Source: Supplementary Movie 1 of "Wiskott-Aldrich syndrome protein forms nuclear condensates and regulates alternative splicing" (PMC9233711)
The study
WASP is an actin nucleation factor of blood cells, mutated in an X-linked immunodeficiency. The authors use patient-derived and gene-edited stem cell models, and light-controlled protein fusions, to ask what WASP does in the nucleus, including in RNA splicing.

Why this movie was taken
It is the test of full-length, wild-type WASP; companion movies show its N- or C-terminal disordered region alone. A live HEK293 cell expresses WASP fused to mCherry (red) and Cry2, a plant protein that self-associates under blue light, with a nuclear localization signal. Red shows where the fusion protein is; nothing else is labelled. The cell is activated with 488 nm light and imaged on a confocal microscope at 37 °C. Single panel. The printed clock runs from 00:00:00 to 00:02:33 (read as h:min:s), 52 frames, so about 3 s apart. Scale bar 2 µm. The exact moment blue light starts is not stated.

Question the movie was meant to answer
Does the distribution of full-length WASP fusion protein change under blue light, and if so how, where and how fast?

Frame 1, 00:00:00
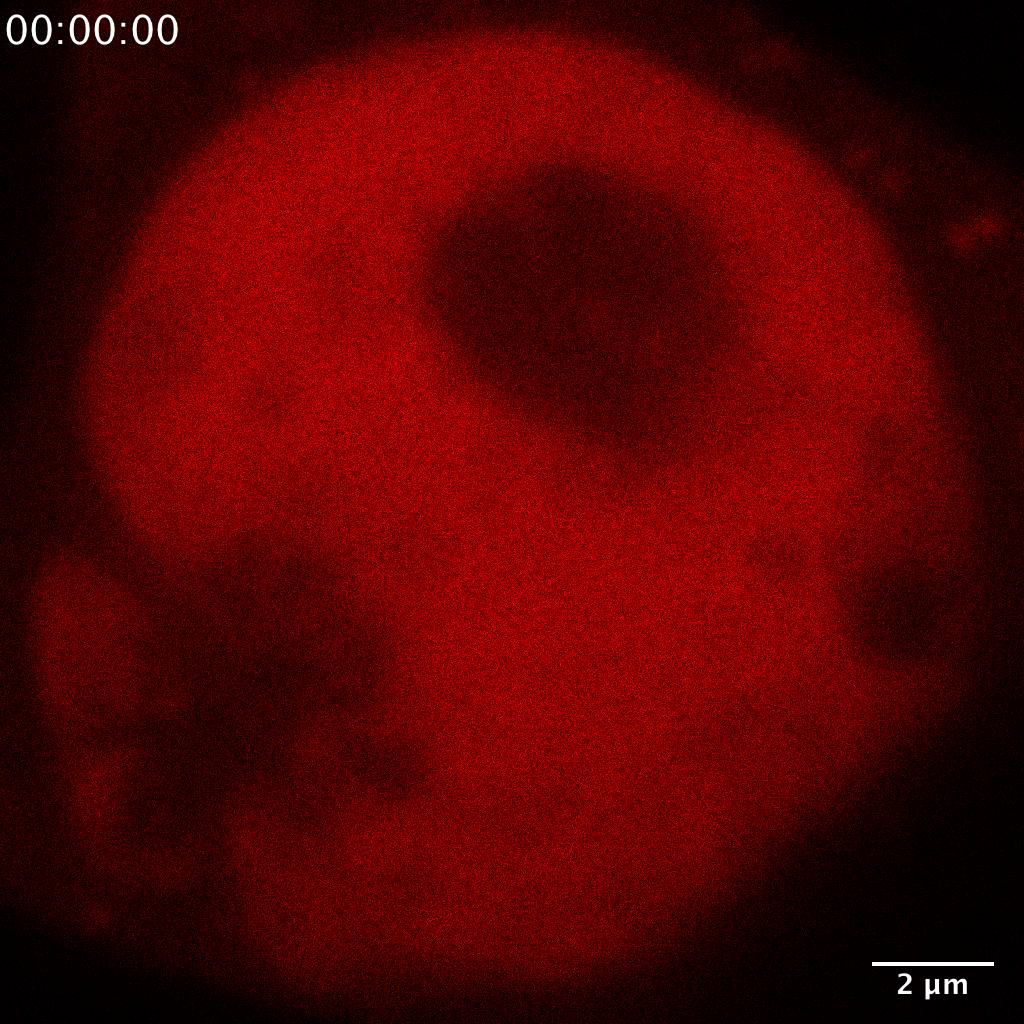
The WASP-mCherry-Cry2 fusion is dissolved through the nucleus of this HEK293 cell, with no condensed clusters visible yet. Its nuclear localization signal has brought it in through the pores: the nucleus, roughly 15 µm across, is far brighter than the thin rim of cytoplasm, where a dim haze and a few weak specks remain. Within the nucleoplasm the fusion is smooth and nearly even, as expected of freely diffusing molecules or complexes too small to resolve. It is depleted from a 5 µm rounded body that is probably a nucleolus, whose dense RNA and protein commonly exclude such fusions, and from smaller pockets. The large irregular gap on one flank could be another nucleolus or a fold of the nuclear envelope; without a second marker I cannot tell.

In the cytoplasm of blood cells, WASP relieved of autoinhibition activates Arp2/3 through its C-terminal VCA region. It also carries disordered, proline-rich stretches that can support many weak contacts. HEK293 cells normally have little or no WASP, so this tests the expressed protein. Blue light makes Cry2 self-associate, raising the fusion's valence. If WASP's own contacts then suffice, the diffuse pool should condense into foci; otherwise it may stay dispersed. Cry2 can cluster somewhat alone, so foci would need a Cry2-only control.

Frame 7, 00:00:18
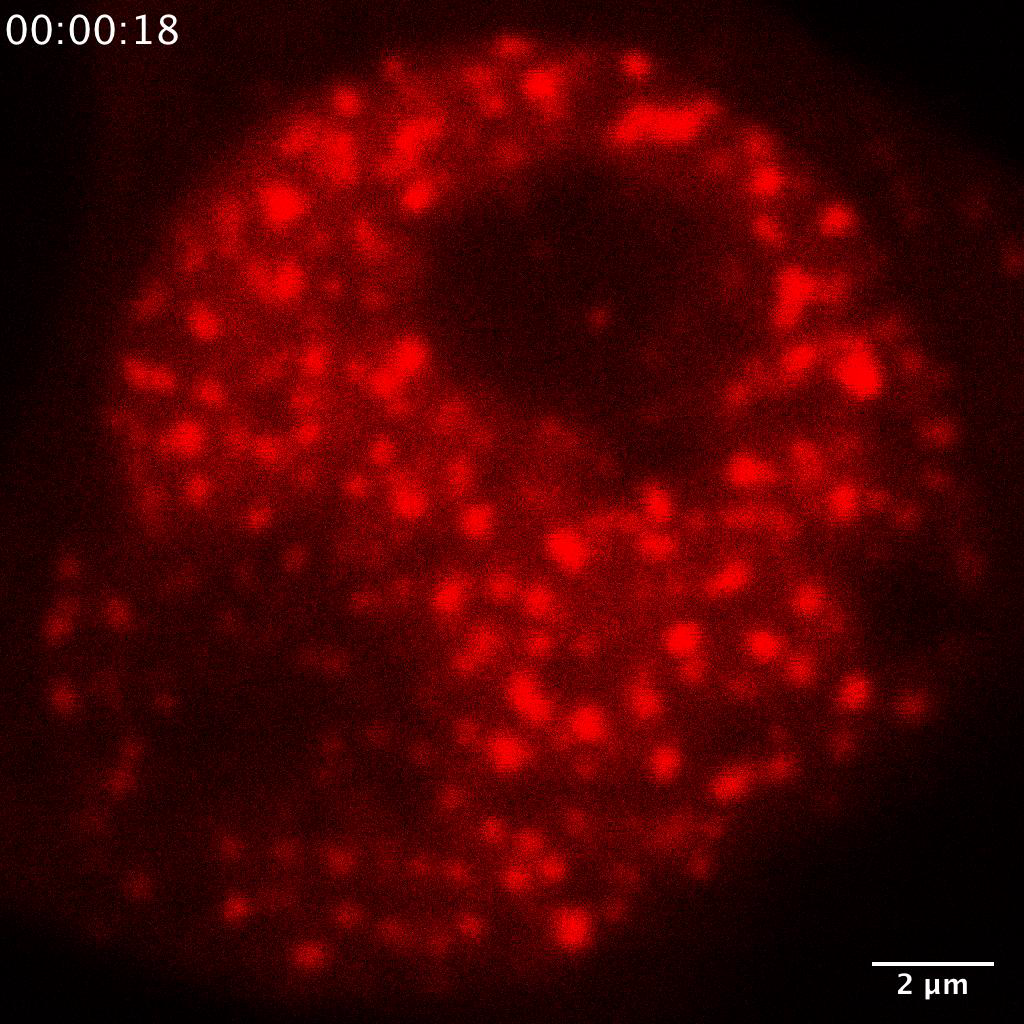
The nuclear WASP fusion condenses out of solution within seconds: its smooth pool turns grainy by 3 s, breaks into discrete foci by 6 s, and by 18 s has gathered into more than a hundred foci, mostly about 0.3-0.7 µm across. The nucleoplasm between them loses about a quarter of its signal while the nucleus as a whole loses about an eighth, so existing molecules are being redistributed; import or synthesis would be too slow, and bleaching alone would not build foci.

Foci arise almost everywhere at once, suggesting that light-linked Cry2 pushes the fusion past an assembly threshold throughout the nucleoplasm rather than delivering it to a few pre-existing bodies. The probable nucleolus also changes: one small central focus appears there by 3 s, and the surrounding dim signal falls by about a third by 18 s. Fusion may be drawn out of it, or less light may spill in from nucleoplasm above and below as that pool condenses.

Most new foci appear in the first 9-12 s; afterwards recognisable foci mainly hold position and brighten slightly, probably hemmed in by chromatin. Some elongated ones may be neighbours touching, but fusion is not established, nor is liquid behaviour.

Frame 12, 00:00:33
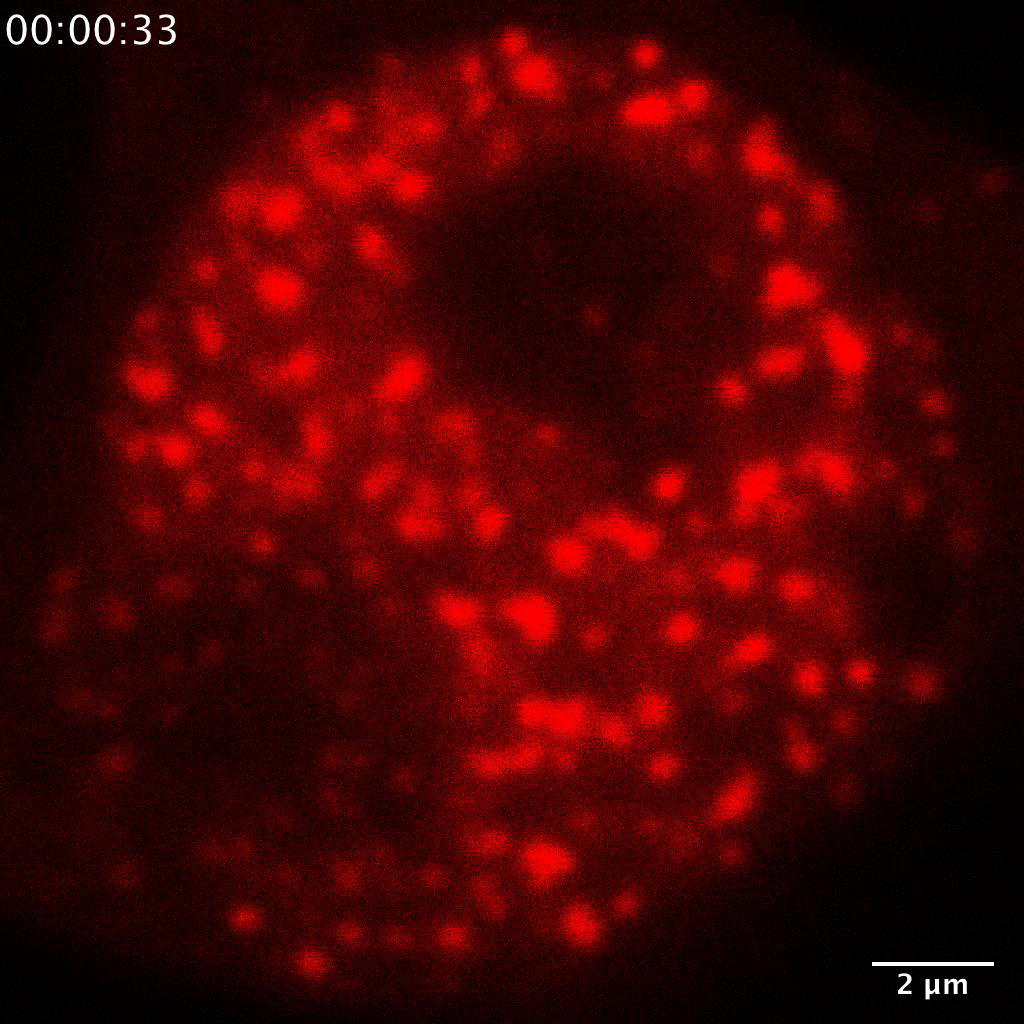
The WASP fusion has moved from forming new foci to coarsening: the nucleus now holds fewer, larger bodies, built partly by neighbours joining. Below the probable nucleolus, two small adjacent foci meet, form an elongated body and draw into a more compact one by 33 s. Near the lower nuclear edge, a cluster of three or so gathers into a single bright focus over about 10 s. This strengthens the case for coalescence, which I had left open, though a single optical plane cannot exclude some overlap in depth.

Other groups touch without rounding up, staying as lumpy rows or arcs, so relaxation is slow or incomplete. The bodies may be viscous, cross-linked by Cry2 or held by chromatin. Most isolated foci shift only a few tenths of a micrometre, so encounters are probably local.

Haze persists between foci, so part of the fusion remains dispersed or in assemblies too small to resolve. The probable nucleolus still largely excludes it.

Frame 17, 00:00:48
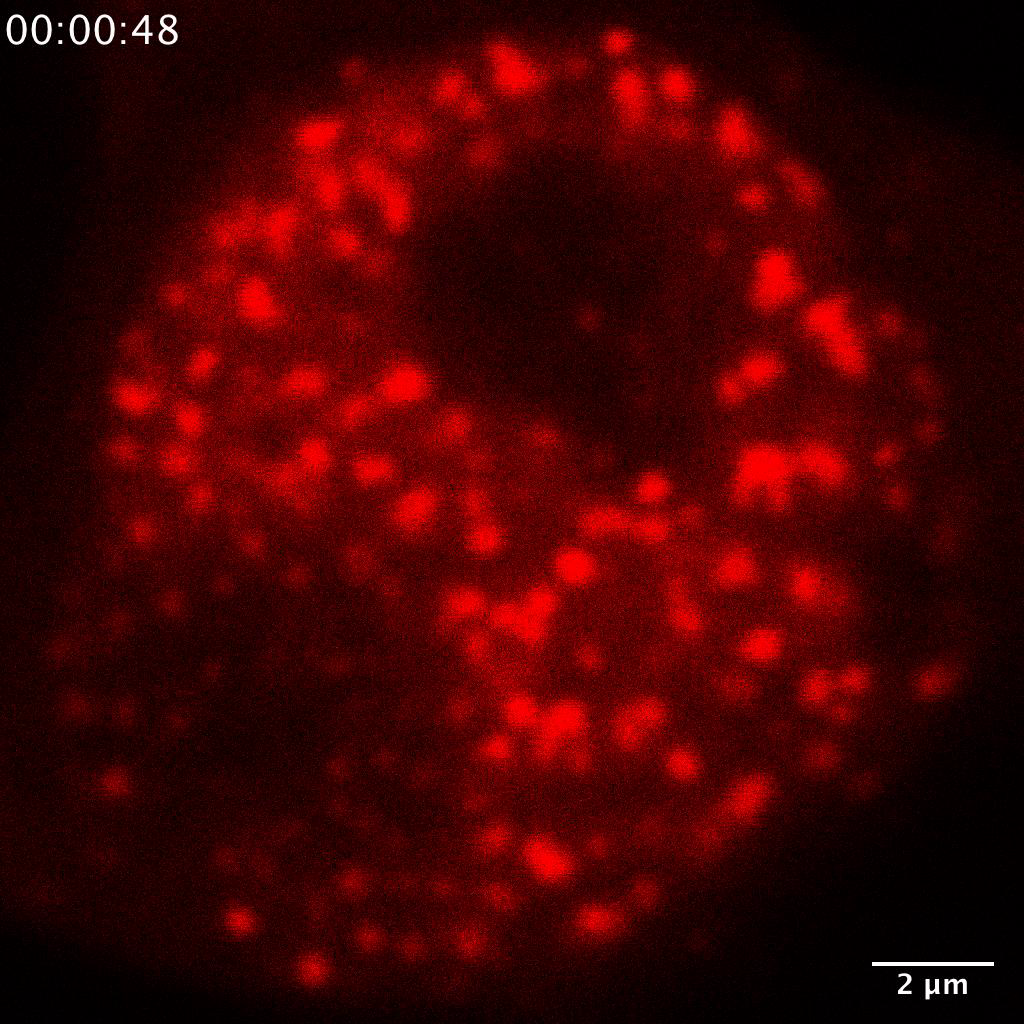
The WASP condensates are now coarsening slowly and incompletely. No new wave of foci appears, and the haze between them and the dim probable nucleolus look much the same, suggesting the early supply of dispersed fusion is no longer being drawn down quickly.

Neighbours still meet: in the lower nucleus, two foci approach by 42 s and become one elongated body by 45-48 s. But contact is not always merger. The large clump beside them gathers between 36 and 45 s, then resolves into lobes again by 48 s, and the compact body above it becomes lobed too. Some apparent mergers are therefore probably clustering or overlap in depth, which tempers my earlier case for coalescence. Slow relaxation would fit viscous or Cry2-cross-linked bodies.

Foci around the periphery also shift together by about 0.2-0.3 µm, and by less on the right flank, as if the nucleus had turned about 2° counter-clockwise in 15 s. Some movement I read as individual drift is thus probably shared, consistent with condensates held in the chromatin meshwork.

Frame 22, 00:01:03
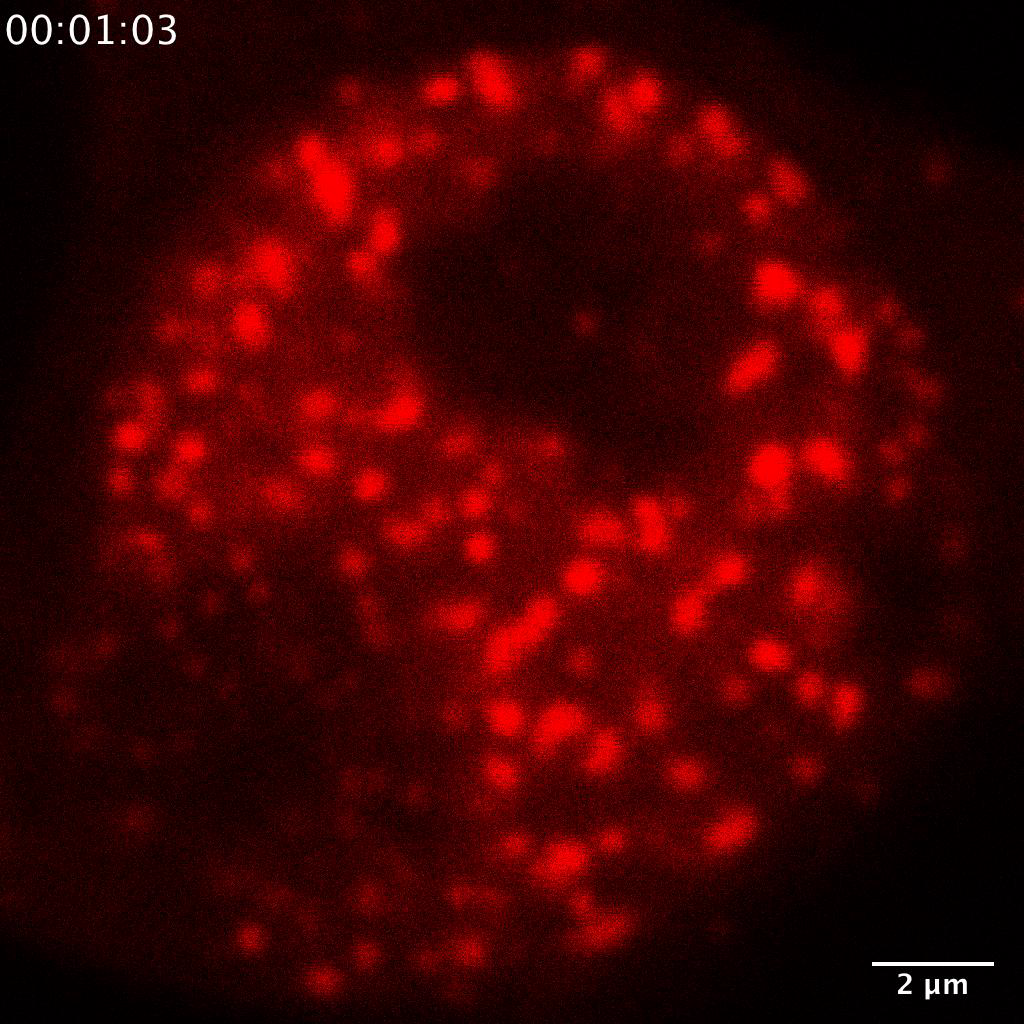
The WASP condensates keep rearranging locally, but most contacts still do not end in compact round bodies. Against the upper-left nuclear edge, neighbouring foci close up from 51 s into a bright body about 1.5 µm long by 60 s, which is still elongated and lobed at 63 s. Beside the probable nucleolus, two touching foci become one short rod by 60 s. Meanwhile the bridged clump on the right separates into two bodies. Such joining and parting suggests slow relaxation or weak adhesion, probably from a Cry2-linked network, though movement through the optical plane could mimic either.

The shared drift continues: in these 15 s foci on the left flank move down by nearly 0.4 µm, those at the bottom move right by about 0.2 µm, those along the top move slightly left and down, and those on the right hardly move. This fits a slight counter-clockwise rotation, a little over 1°, with a small downward shift of the nucleus carrying chromatin-held condensates.

Haze and nucleolar exclusion are little changed, so most reorganization now involves existing condensates.

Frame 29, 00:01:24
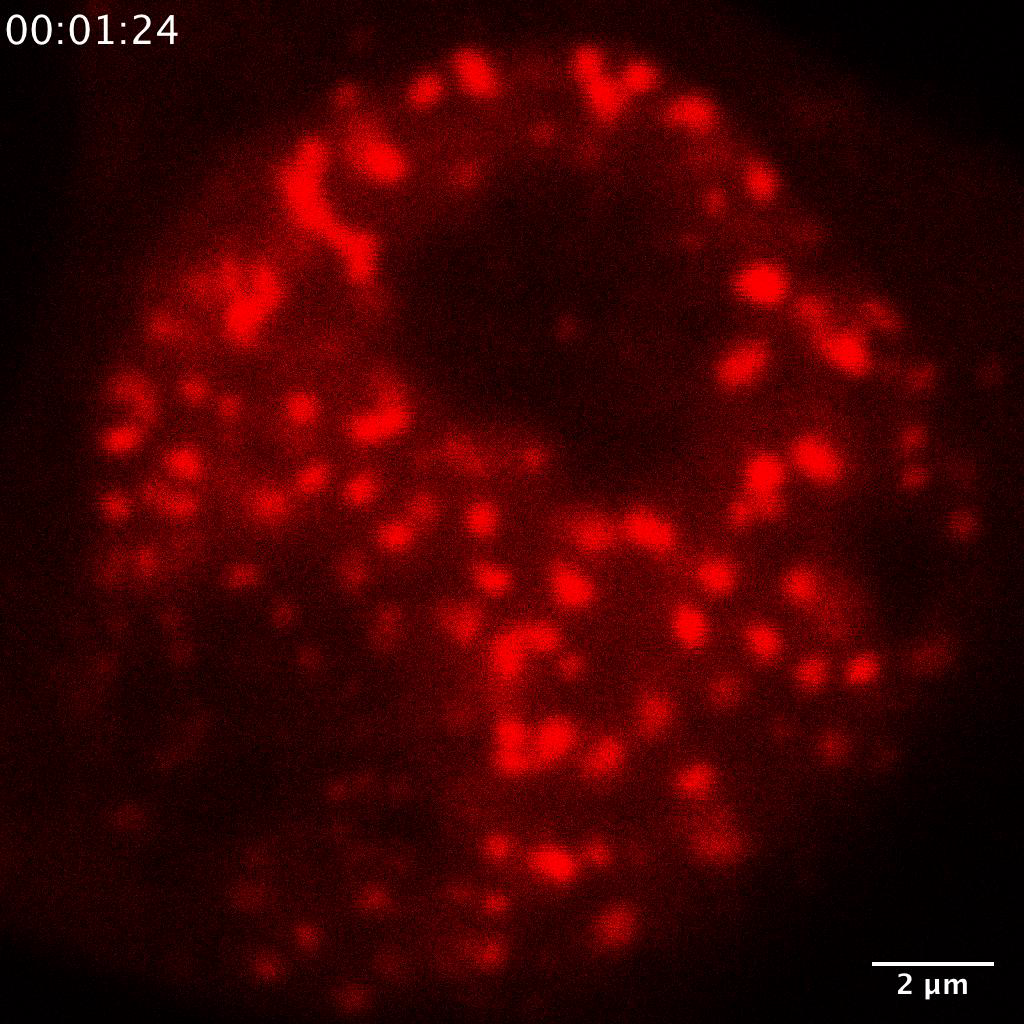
The WASP condensates are still coarsening, but by linking into chains and lobed clumps rather than by maturing into large droplets: resolvable bodies fall by nearly a fifth over these 20 s and their mean area rises by about as much. Near the nuclear edge, the bright elongated body joins the neighbouring pair beside the probable nucleolus by 78 s, making a bent chain about 2.5 µm long that is still uneven at 84 s. Next to it, two foci meet in an irregular body, and in the lower nucleus three gather by 81 s but keep their lobes. The short rod beside the probable nucleolus has stayed elongated for over 20 s. Bodies this small would round up quickly if they were very fluid, so they are probably viscous, Cry2-cross-linked or pinned by chromatin.

Adhesion is still not permanent: one touching pair in the lower nucleus separates. A lower peripheral focus becomes faint and blurred from 69 s, which could be dissolution but more likely departure from the optical plane.

The shared drift slows to about 1° of turn: foci on the left flank still move down and those at the top left, while those on the right flank show almost no upward movement. The haze persists, fading little beyond bleaching.

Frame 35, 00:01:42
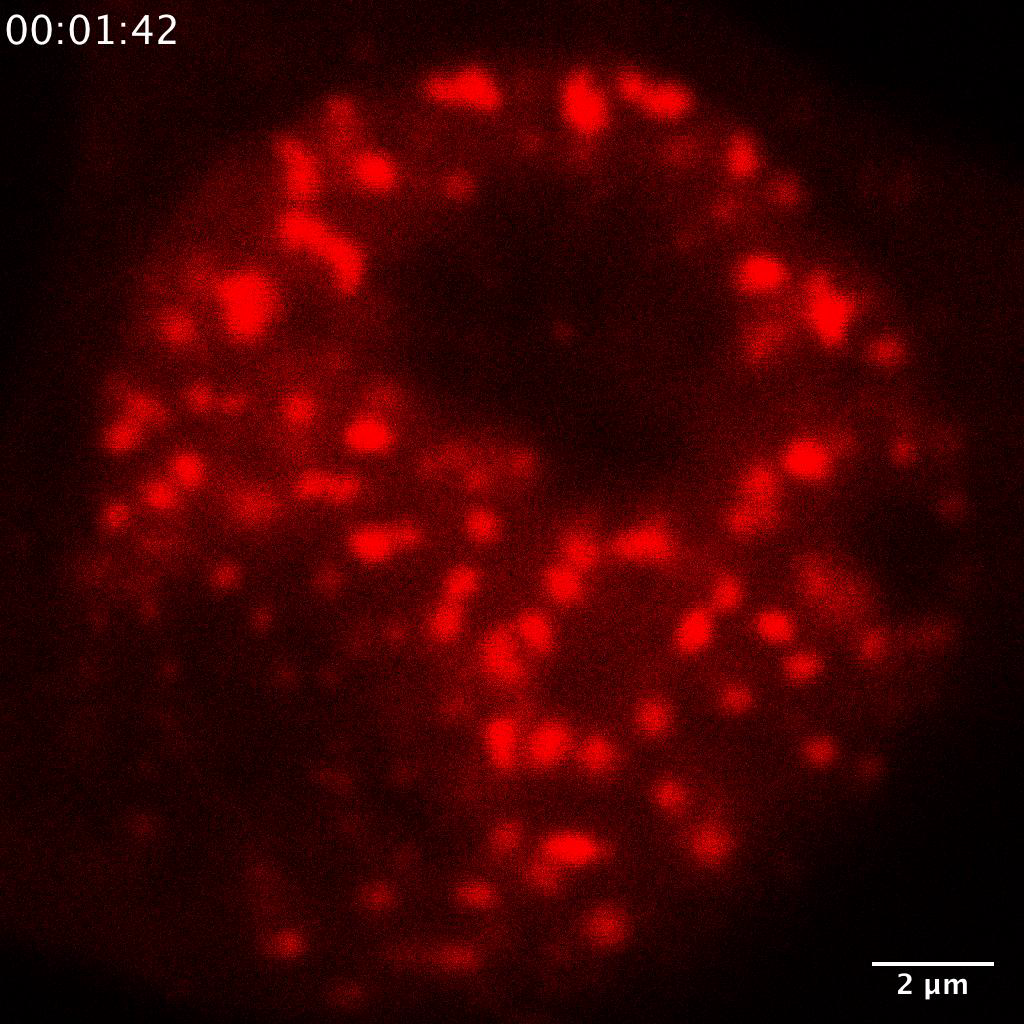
The WASP condensates are swapping partners rather than steadily growing: they adhere, but only some contacts become compact bodies. Below the probable nucleolus, one focus parts from its neighbour around 93 s and touches a different one by 99 s. The long bent chain near the nuclear edge breaks into two elongated pieces at about 93-96 s, so it was a loose string, not a continuous droplet. In the lower nucleus a hooked body closes up by 96-99 s, then reopens into lobes. The three gathered foci open into a hook and divide by 102 s: two remain together as one upright body while the third parts from them.

Yet the irregular body next to the chain becomes rounder and stays so, and a clump on the opposite flank also compacts. Some material can therefore probably relax over 10-20 s. The shared rotation nearly stops in this interval, to less than half a degree, while partners keep changing, so the partings are more likely due to local motion of chromatin or of the condensates than to turning of the nucleus.

Two bodies beside the probable nucleolus fade and blur, more likely leaving the optical plane than dissolving. Haze and nucleolar exclusion persist, with no new burst of assembly.

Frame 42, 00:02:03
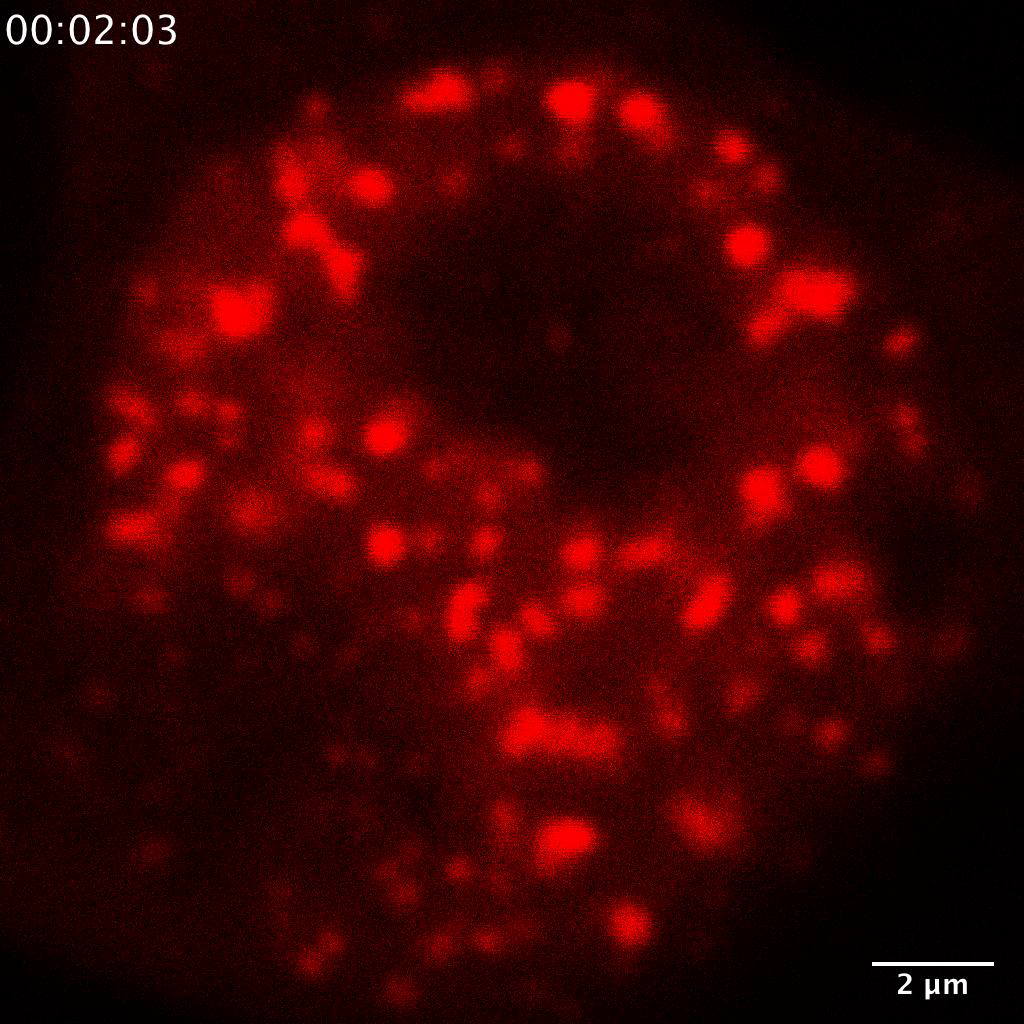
The WASP condensates keep adhering locally, and several contacts now last long enough to become continuous-looking bodies. In the lower nucleus, the upright body and the focus beside it join by 105-108 s and draw into a short body by 117 s, then another focus joins by 120 s. The result is a rod about 2 µm long, still uneven at 123 s. A neighbouring pair nearer the right flank joins by 108 s into a smoother rod that persists, and an elongated body at the top edge rounds up. Between the two rod-forming sites, however, another pair joins by 114 s and has split by 123 s.

This mix still suggests partial fusion with slow relaxation, probably limited by Cry2 links or surrounding chromatin. Beside the probable nucleolus, two blurred bodies brighten again; if these are the ones that faded earlier, focal movement explains them better than dissolution. One of them, the short rod, touches the large compact body on that flank by about 117-120 s and stays attached. The rotation resumes in the same sense, by about 1.6°, and now foci on the right flank move up by roughly 0.2 µm. Haze and nucleolar exclusion persist.

